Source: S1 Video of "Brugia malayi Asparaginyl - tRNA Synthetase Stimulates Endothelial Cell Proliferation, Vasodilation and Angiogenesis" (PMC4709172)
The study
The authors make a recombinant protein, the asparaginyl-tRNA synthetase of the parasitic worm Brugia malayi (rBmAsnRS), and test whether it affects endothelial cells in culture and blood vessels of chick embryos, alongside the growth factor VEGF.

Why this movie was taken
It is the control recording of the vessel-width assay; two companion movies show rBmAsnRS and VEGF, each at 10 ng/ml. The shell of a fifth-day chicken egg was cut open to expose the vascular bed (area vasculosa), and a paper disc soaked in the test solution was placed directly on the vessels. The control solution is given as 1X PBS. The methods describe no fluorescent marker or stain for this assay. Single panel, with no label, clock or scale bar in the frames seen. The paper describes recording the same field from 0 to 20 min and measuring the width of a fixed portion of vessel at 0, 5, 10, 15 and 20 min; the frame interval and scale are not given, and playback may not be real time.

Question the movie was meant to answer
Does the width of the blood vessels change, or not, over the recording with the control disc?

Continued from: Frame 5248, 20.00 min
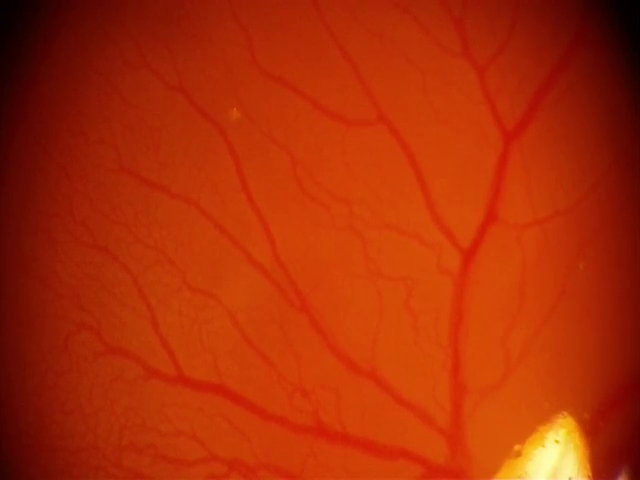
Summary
The yolk-sac vessels carry nutrients and oxygen to the five-day chick embryo, driven by its heart. They are endothelial tubes seen through the haemoglobin inside them, so the movie shows the width of the blood column; wall and flow stay unseen. By label time, main trunk, forks and tributaries stay filled and keep about the same width from 0.00 to 20.00 min, without visible bleeding, spasm or collapse. From about 3 to 7 min the blood-rich mass inside the thick curved vessel darkens and clears rhythmically, most simply the beating heart.

What changes in the bed is mechanical. Everything jumps together twice, within the first two seconds by the label and at about 0.5 min, as if the egg was moved. The vascular sheet then creeps toward the embryo side, more slowly after about 9 min. A bright patch appears over the embryo-side structures at about 7 min, then grows with reversals. I read it as glare from a wet, perhaps drying, surface: fixed specks stay put while its outline sweeps past them, which argues against an object sliding in. Just before 19.79 min everything shifts together and reverses, probably through handling. Fine vessels blur and clear with these moves and do not empty.

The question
The vessels show no overall change in width with the control disc, but the movie answers the question only partly. Averaged along its length, the main trunk stays within about 3% from 0.03 to 19.59 min. Locally it is less steady: just below the lower fork it becomes about 10% broader while losing about as much contrast, and the vessel just above that fork becomes about 5% slimmer. Tilt, local blur or a neighbouring vessel sliding alongside could produce such opposite drifts, but a small local change cannot be excluded, and a single chosen portion could mislead. Focus at 19.8–20.0 min adds error, and glare hides vessels near the convergence.

This is one egg, the disc was never clearly identified and labels may not match assay time. The companions did not supply a clear positive case: one main trunk with rBmAsnRS and two trunk stretches with VEGF changed by no more than about 5% when compared the same way, though the VEGF movie is coarse and I measured few vessels. Whether this bed can respond therefore remains open.

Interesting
1. The vascular sheet slides toward the embryo side while the thick curved vessel barely moves and surface specks lag (3–10 min). It also stretches unevenly: spacing between the two forks grows by about 12% from 2.5 to 11.7 min, while trunk length varies by about 1%. The layers may be mechanically uncoupled, or differ in depth. I am fairly sure of the relative motion, unsure of its cause. Beads placed on each layer, with depth imaging and an egg kept warm and humid, would separate sliding from tilt or drying.

2. The bright patch shrinks and regrows (12–19 min), most clearly at 14.9 and 18.2–18.7 min. The embryo or amnion may rock the surface from below; fluid or light could do the same. Confidence is low. Fast filming under fixed light, before and after stopping embryo movement, would test this.

3. Thin winding branches run beside smooth, straighter trunks. They could be arteries and veins, or young and remodelled vessels; the shapes are clear, the identity is a guess. Red-cell tracking would give flow direction, and ephrinB2/EphB4 staining would give arterial or venous identity. Measuring each class separately would show whether pooling hides opposite responses.

